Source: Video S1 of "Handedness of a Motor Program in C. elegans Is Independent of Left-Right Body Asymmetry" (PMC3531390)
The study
The authors watch Caenorhabditis males mating on agar plates, score the direction of each turn around the mate, and ask whether turning has a side preference and how this relates to body anatomy, strain and species.

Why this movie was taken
It illustrates the turns that were scored. A male slides its tail backwards along its mate, searching for the vulva; near the mate's head or tail it can bend sharply toward its ventral side to continue on the opposite surface. Turns were scored as "under" (toward the agar) or "over" (away from it). The same male is shown throughout, lying on its right side; in this position an under turn counts as right and an over turn as left. Filmed without fluorescent markers, with a digital camera on the microscope eyepiece tube. Genotypes are not stated for this movie; C. elegans males were normally scored with vulvaless lin-2 adult hermaphrodites. No clock or scale bar is given; many frames are duplicates, and playback speed is unknown.

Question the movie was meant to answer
At each turn, does the male's tail pass under or over its mate, and does this change during the movie?

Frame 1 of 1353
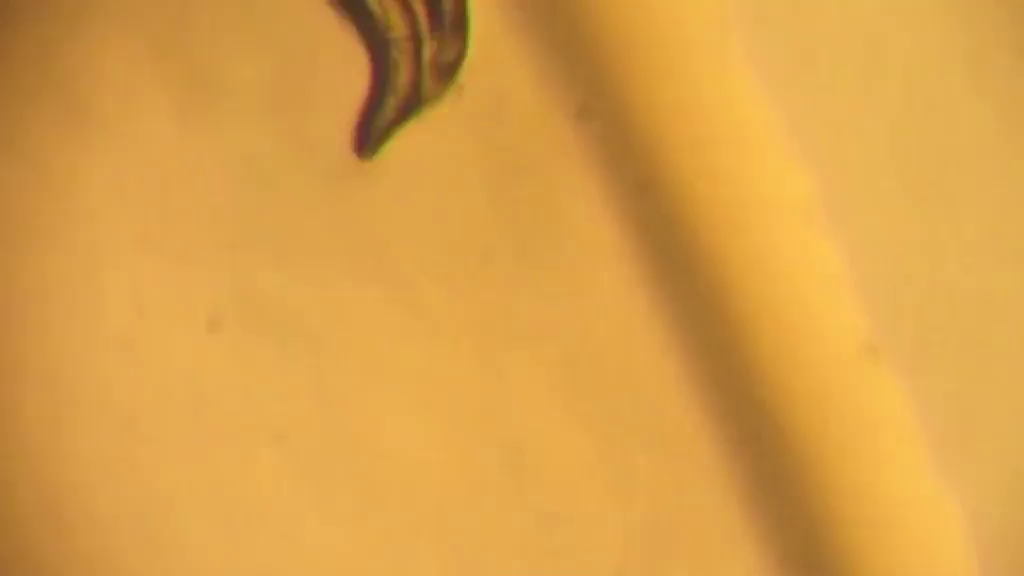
The system is a mating pair of nematodes: a male whose tail is both sensor and motor, and the mate whose surface it searches. In other work on C. elegans, ciliated neurons in the rays of the cuticular fan sense contact with the mate, and the male backs up with the ventral tail surface pressed against her. Near her head or tail he makes a tight ventral bend, helped by serotonin from CP motor neurons acting on the diagonal tail muscles, that carries the tail to her opposite side so the search for the vulva can continue (PMC8374539). The fan and rays are broadly bilateral, so a turn could in principle deviate toward either side. This male lies on its right side, so passing under the mate counts as a right turn and passing over as a left turn; the movie tests which it does, and whether that stays constant.

At the start the pair is already coupled, but no turn can be scored. A thicker, tapered body with a blunt tip, probably the mate's head, reaches into view, and a slimmer body lies flush along one flank and stops short of that tip, so he has probably just backed his tail up to her end. Fan and rays are not resolved. The broad, blurred diagonal band lacks visible anatomy and is probably relief in the agar rather than a worm.

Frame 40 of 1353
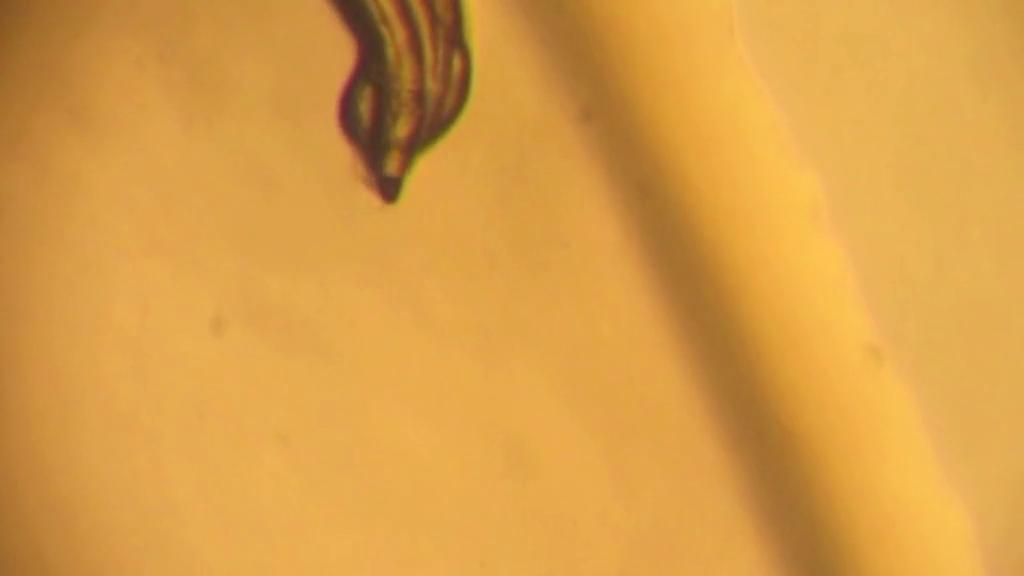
The male is probably bending its tail around the tapered end of its mate, the start of a turn. The lengthwise strips are two bodies lying side by side; the slimmer one, on the convex side, is probably the male pressed along the mate. Partway through the interval a new swelling appears on the mate's opposite flank, just behind the tip, and it widens into a distinct lobe with a bright centre. That fits a tail emerging on the far side as ventral bending brings it round, although flexing of the mate's own body could contribute. Meanwhile the mate's tip pushes farther into view and swings, so she is probably moving during the search.

The mate's central edges run unbroken across the presumed crossing, and none of the male's edges cuts across her there, which favours passage under her (a right turn). With the crossing only just made, I would not score it on outline alone.

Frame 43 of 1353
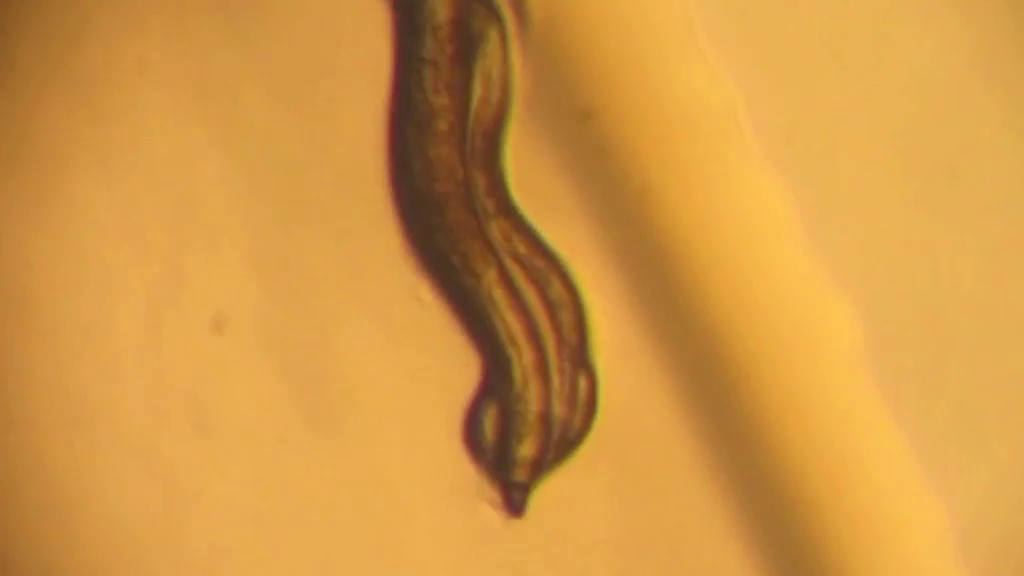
The male and mate hold essentially the same coupled posture, so the tail is probably still wrapped around her tapered end partway through a turn. Their large, sudden displacement preserves the bend and the lobe and runs along the agar ridge, which hardly seems to shift, so it is better explained by the plate being recentred than by crawling. This also weakens my earlier use of the advancing tip as evidence that she was moving.

More of the pair is now exposed. A slim body, probably the male, lies flush along a thicker one and follows its curve, with a continuous boundary between them. This supports the two-body reading: the male probably keeps his ventral side against her while the tail bends, with the lobe on her opposite flank being his tail emerging. Her lengthwise edges still seem to pass uninterrupted near the tip, again weakly favouring an under (right) turn, but transmitted light does not resolve which body is on top.

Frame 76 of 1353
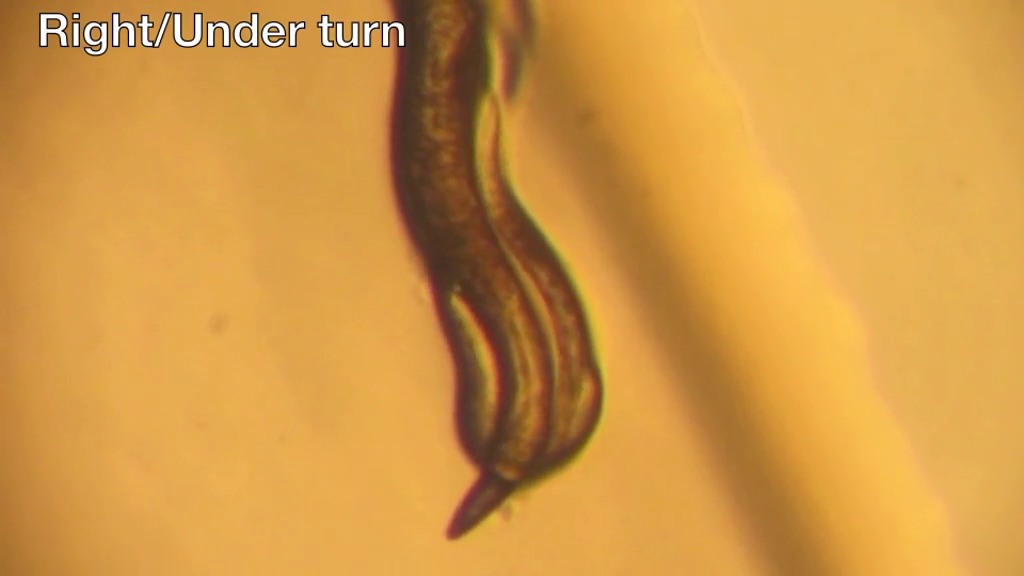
The male is completing the bend and backing up his mate's opposite flank, so the vulva search continues on her new side. The lobe lengthens steadily away from her tip into a slim strip lying along her, with its leading end moving toward her midbody while the bend stays near the tip. That is what a tail fed around a fixed bend by backward crawling would do, and it makes flexing of her own body an unlikely source of the lobe. The tail probably stays pressed to her by ventral muscle tone, with ray contact guiding it; neither is resolved here.

The authors' label now scores this as a right/under turn. Her edges still appear continuous across his presumed crossing near the tip, which agrees, although optics alone would not prove the depth order.

Her free tip also extends and swings toward the side he has reached, so she is moving after all; its rounded shape suggests a head.

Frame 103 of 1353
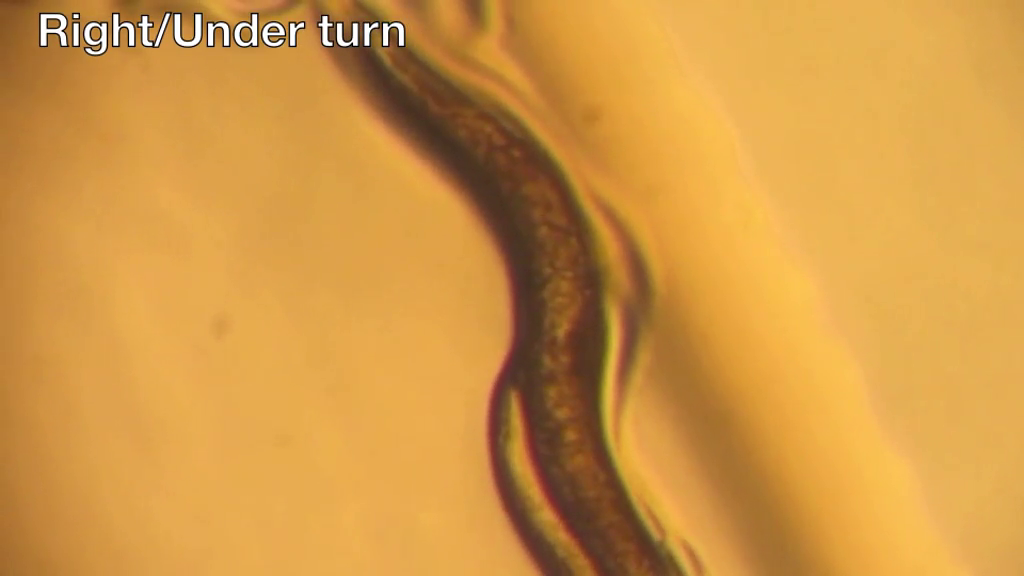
The male keeps reversing along his mate, drawing the rest of his body around her end while his tail scans the new side. On the newly reached flank his tail extends farther along her. On the original flank, his slender tapered end, probably his head, slips the opposite way, toward the bend. The two ends start well apart, come level, then pass each other along her length. Opposite motion on her two sides is what one body sliding around a turn would do, and strengthens the backward-crawling reading. Body-wall muscle probably drives this, while tail posture and ray contact hold him against her.

This continues the same right/under turn. He does not visibly pause at a vulva as his tail follows her granular, probably intestinal, region. Much of the pair's abrupt shift along the agar ridge is probably recentring; it takes the bend out of view, so the crossing can no longer be checked.

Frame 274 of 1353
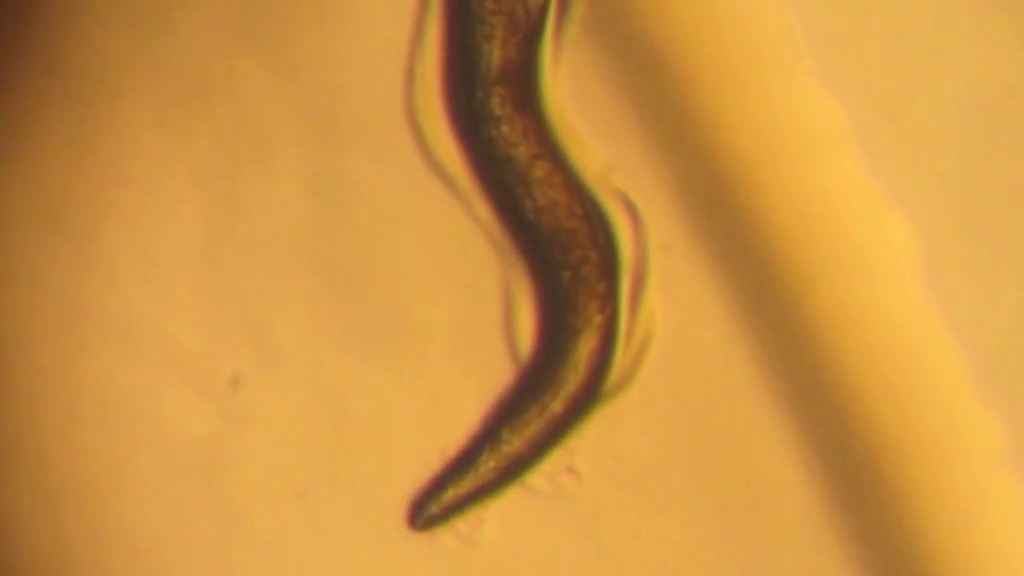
The male backs along the whole flank to his mate's opposite end and turns a second time, continuing his circuit of her surface. His tail tip advances steadily until it reaches her pointed tip, probably her tail, then quickly curls round it and doubles back along her other side. His opposite tapered end, probably his head, follows up the flank he has just scanned, so his whole body is still sliding backward. Ray neurons probably detect the end of her body and trigger the ventral bend, with contact keeping him against her. He never visibly stopped along this flank, as expected if he detected no vulva there or she lacks one.

The first label has faded, so this turn has no score of its own. Within his loop, though, her tapering outline runs uninterrupted to its tip while his inner edge is not seen cutting across her, the same appearance as in the labelled turn. That favours another under (right) turn.

After an apparent recentring, her blunter end, probably her head, lies free of him. The pale outlines left beside her are probably fluid or grooves in the agar, not his body.

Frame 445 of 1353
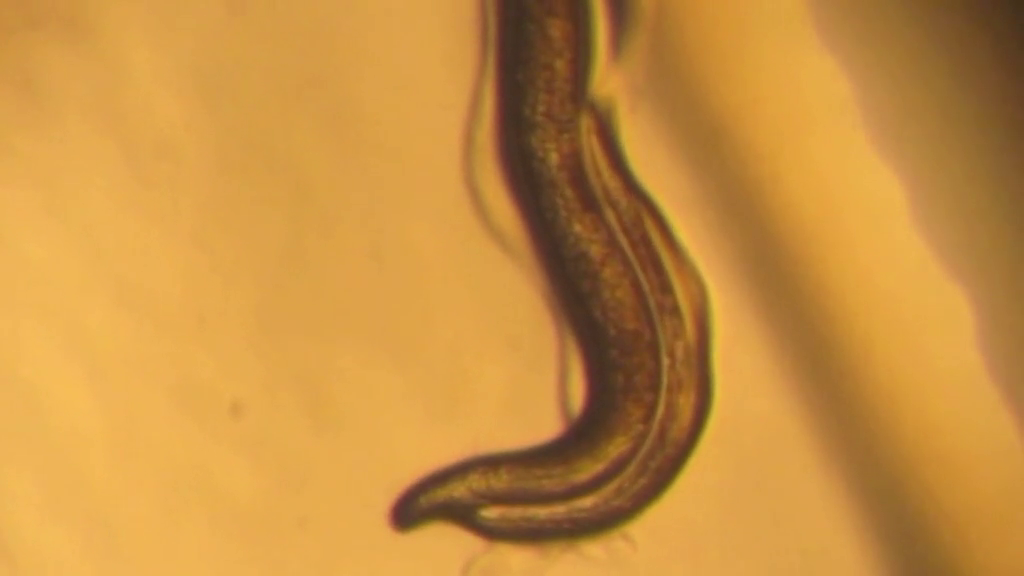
The male has finished the turn at his mate's far end and now backs along her other flank to her probable head, almost closing a circuit of her body. His tail slides steadily down that side, follows her curve and stops just short of her tip. His slender opposite end, probably his head, then comes into view behind, so nearly his whole body lies along her, drawn by backward crawling. Ventral tail posture, guided by ray contact, probably keeps him pressed to her as she bends.

This appears to be the flank he started on. He settles over the pale outline there, which supports reading it as a groove or fluid edge left by his earlier passage. He makes no obvious stop for a vulva.

Her head curls and re-extends before his tail arrives, so she is moving independently. No part of him has emerged beyond her tip, so the next turn cannot yet be scored.

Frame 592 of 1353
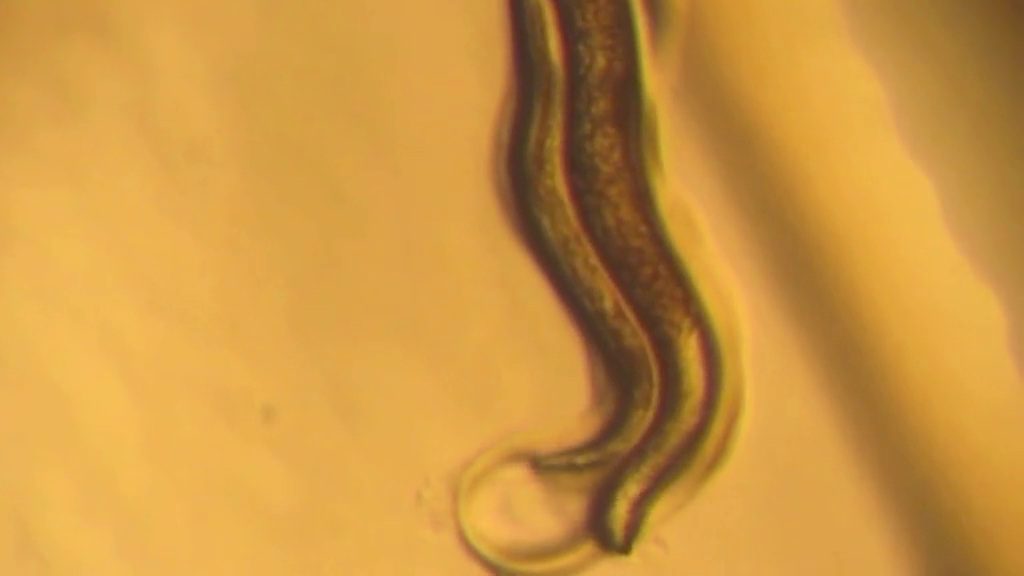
The male has made his third turn, bending around his mate's probable head from the flank where he began and starting a second circuit. The bend itself is quick: his tail wraps her tip, leaving it briefly blunt and overlapped, then emerges on the opposite flank. It then backs steadily along that flank until it passes out of view, while his slender head end slides down the old flank and round the bend, and by the end trails on the new side. Ray contact with her tapering end probably triggers ventral tail muscles, and reversing feeds his body through the curve.

As he withdraws, pale outlines remain where his body has just been, including a ring around the turn, strengthening the groove or fluid-edge reading. Her head straightens and swings free, perhaps released as the wrap passes. He makes no visible vulva stop.

While he is wrapped, both edges of her head run unbroken through his loop to a tip that projects beyond it, and none of his edges crosses her. As in the labelled first turn, this favours passage under her (right), though no label scores it.

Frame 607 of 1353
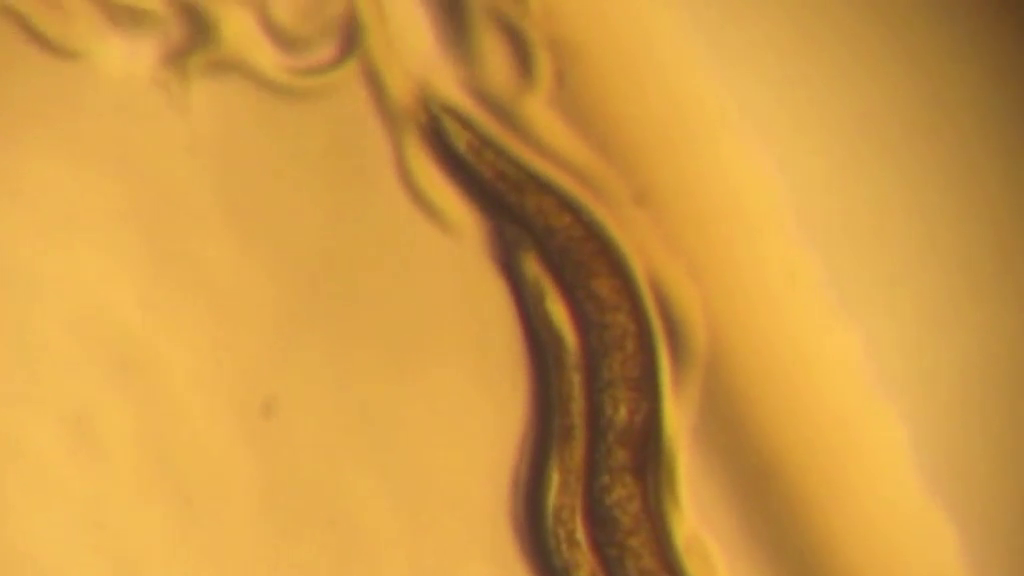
The male is nearing his mate's tail at the end of this second pass, but he has not begun the next turn. Most of the change is recentring: the pair shifts together along the agar ridge, bringing his tail end and her pointed tip into view. His tail lies flush against her flank and blends into her outline a short distance before that tip. Relative to her it gains little, probably one slow backward advance. His head end was still near her head moments earlier, so his body spans most of her length.

Ray contact and ventral tail tone probably keep him pressed to her as her flank narrows. He shows no clear vulva response.

The dark pocket on her opposite flank keeps its form and is probably a groove or fluid edge, not an emerging tail. The curved tracks around her tail fit his earlier turn here. With no crossing visible, neither under nor over can be scored.

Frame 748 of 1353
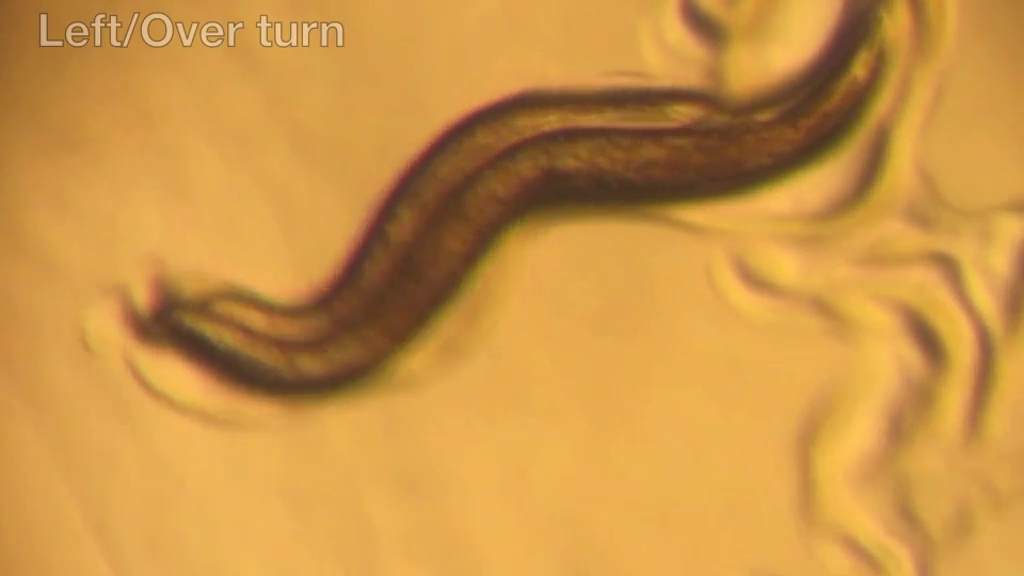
The male is completing a turn over his mate's head, a left turn and the opposite of the first scored turn. He first backs slowly until his tail draws level with her pointed tail tip, perhaps just starting to bend. The film then dissolves into a second sequence of the pair on other agar, so that tail turn is never shown; the time left out, and strictly even the order of the two sequences, cannot be read from the movie.

In the second sequence he is already bent around her blunter end, whose pale interior fits a head with pharynx. His outline runs unbroken across her, hers is interrupted there, and her head projects freely beyond the loop. That is the reverse of the under turns, where her edges ran across him. The over label fades in only as his own head end is rounding her tip, so it may refer to this turn or the one coming, but the crossing supports it here. The same ventral bend can therefore carry one male to either side.

His tail advances along the new flank while his slender head end slips off the old one and is drawn around the tip, leaving a pale outline where he lay. Her head swings as the loop slides off it. He makes no visible vulva stop.

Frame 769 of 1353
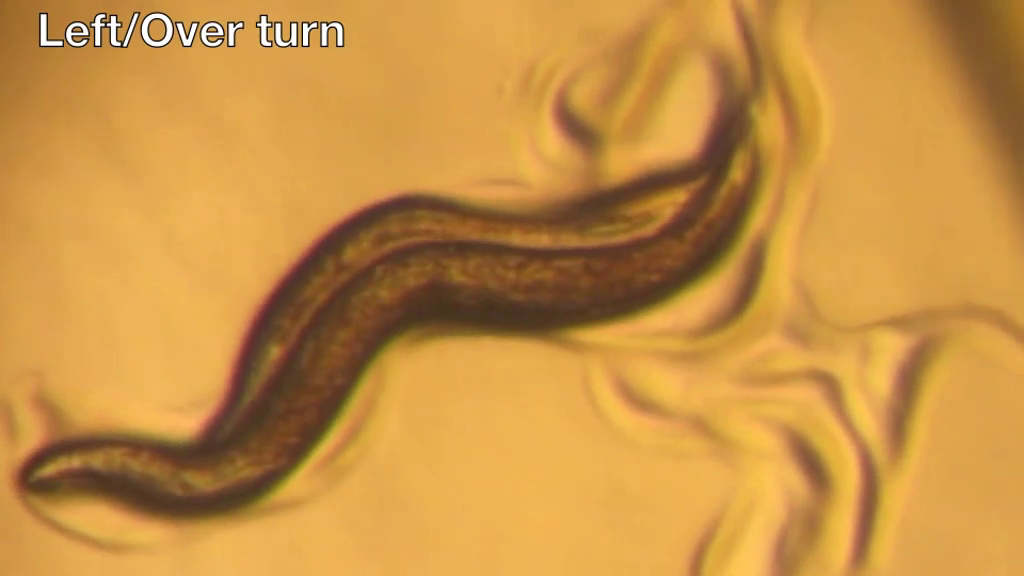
The male has cleared the over (left) turn at his mate's head and is backing along the new flank toward her tail, so he has resumed scanning and no new turn has begun. His tail, ending where the paler slim body stops against her outline, advances steadily to where she starts to narrow. His slender head end meanwhile slips back from beside her head tip, leaving that tip to straighten and taper freely. Both ends shift the same way relative to her by roughly similar amounts, as expected if he crawls backward as a unit, probably driven by body-wall muscle with ray contact and ventral tail tone keeping him pressed to her.

The end ahead of his tail now draws out into a thin point, probably her tail spike, which fits the end just rounded being her head. He passes along her flank without a visible vulva stop. The over label has come up to full strength during this scan rather than at a crossing, so which turn it scores is not certain. The pair's shift together with the agar tracks is recentring, not crawling.

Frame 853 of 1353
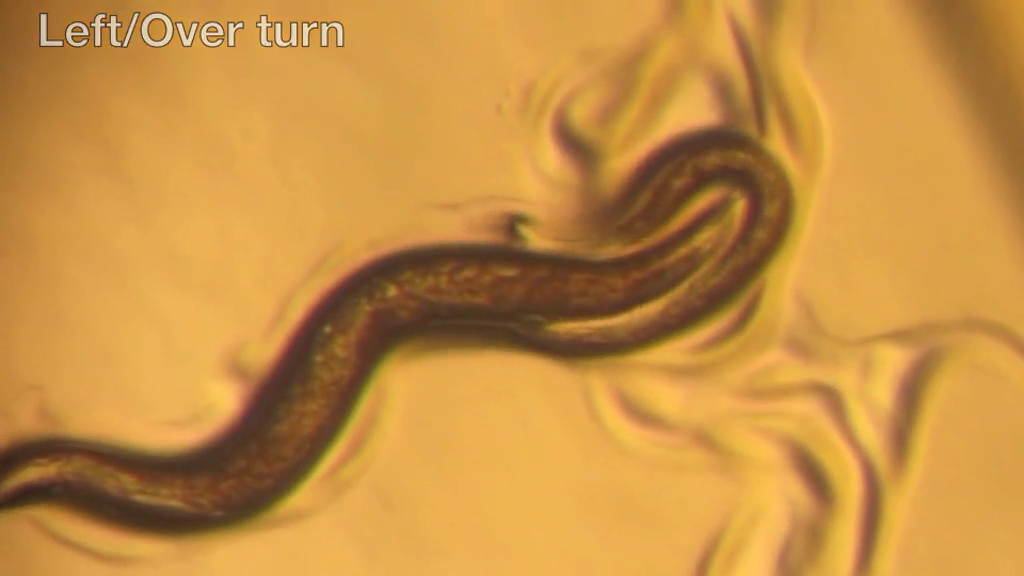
The male has turned again, bending round the end ahead, probably his mate's tail, and now backs along her other flank. His tail curls sharply there, then advances down the new side while the loop stays near the end. His head end briefly flicks away from her, returns, then withdraws along the old flank, fastest late in the interval. These linked movements fit one body fed backward through a ventral bend, with tail muscles probably holding the curve and rays sensing her tapering end.

The agar tracks stay nearly fixed, so this is real movement, and her head end also advances a little. The fine line beyond her tail end keeps its place too, so at least part of what I called her tail spike may be a groove.

His tail crosses over her (left): both of his edges run unbroken across her as the curl forms, and her tapering tail ends at his inner edge, hidden beneath him. The part of him behind the loop also blurs, as it would if he were lifted above the focal plane. The over label stays on throughout the bend and begins to fade only once his tail is running down the new flank, so it may well score this turn, the head turn before it, or both.

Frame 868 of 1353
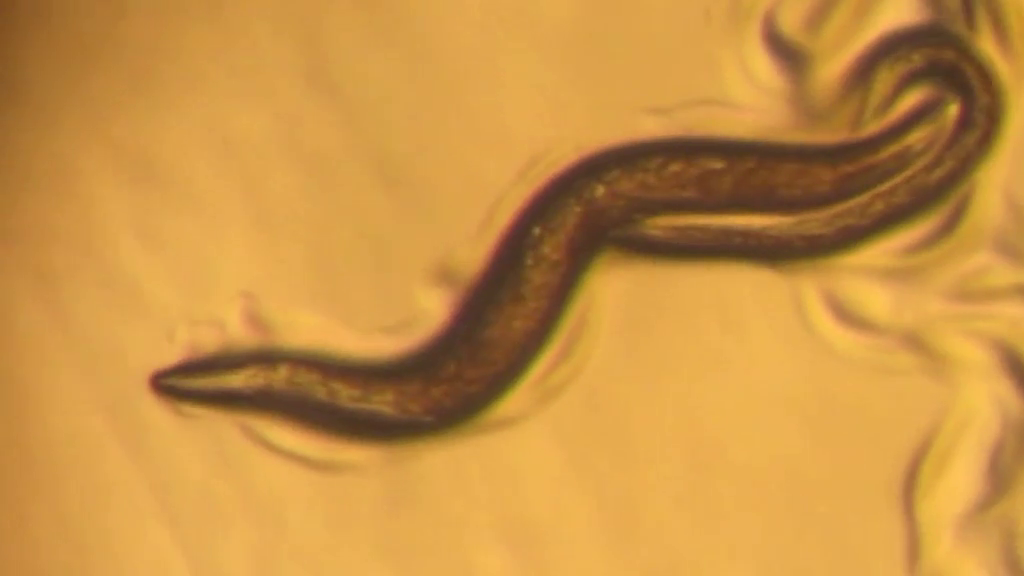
The male continues backing up his mate's flank after bending around her probable tail, so this is the search resuming rather than a new turn. His slim body lengthens along her from the bend toward her midbody by a little over one of her body widths, in uneven steps but without a halt, while the loop stays on her tapering end. His head end, on the old flank, is drawn in to the loop over the same time. Body-wall muscle probably drives the reversal while ventral tail tone holds the curve. I see no vulva stop.

His mate hardly moves, because her body and the nearby grooves shift together as the plate is recentred. Her far end is now fully exposed, with a pale, probably pharyngeal, interior behind a small blunt tip, supporting that end as her head and the bend as her tail.

The over label fades out without a new score. His edges still run unbroken around the loop and her tail still ends at his inner edge, which keeps the case for over (left).

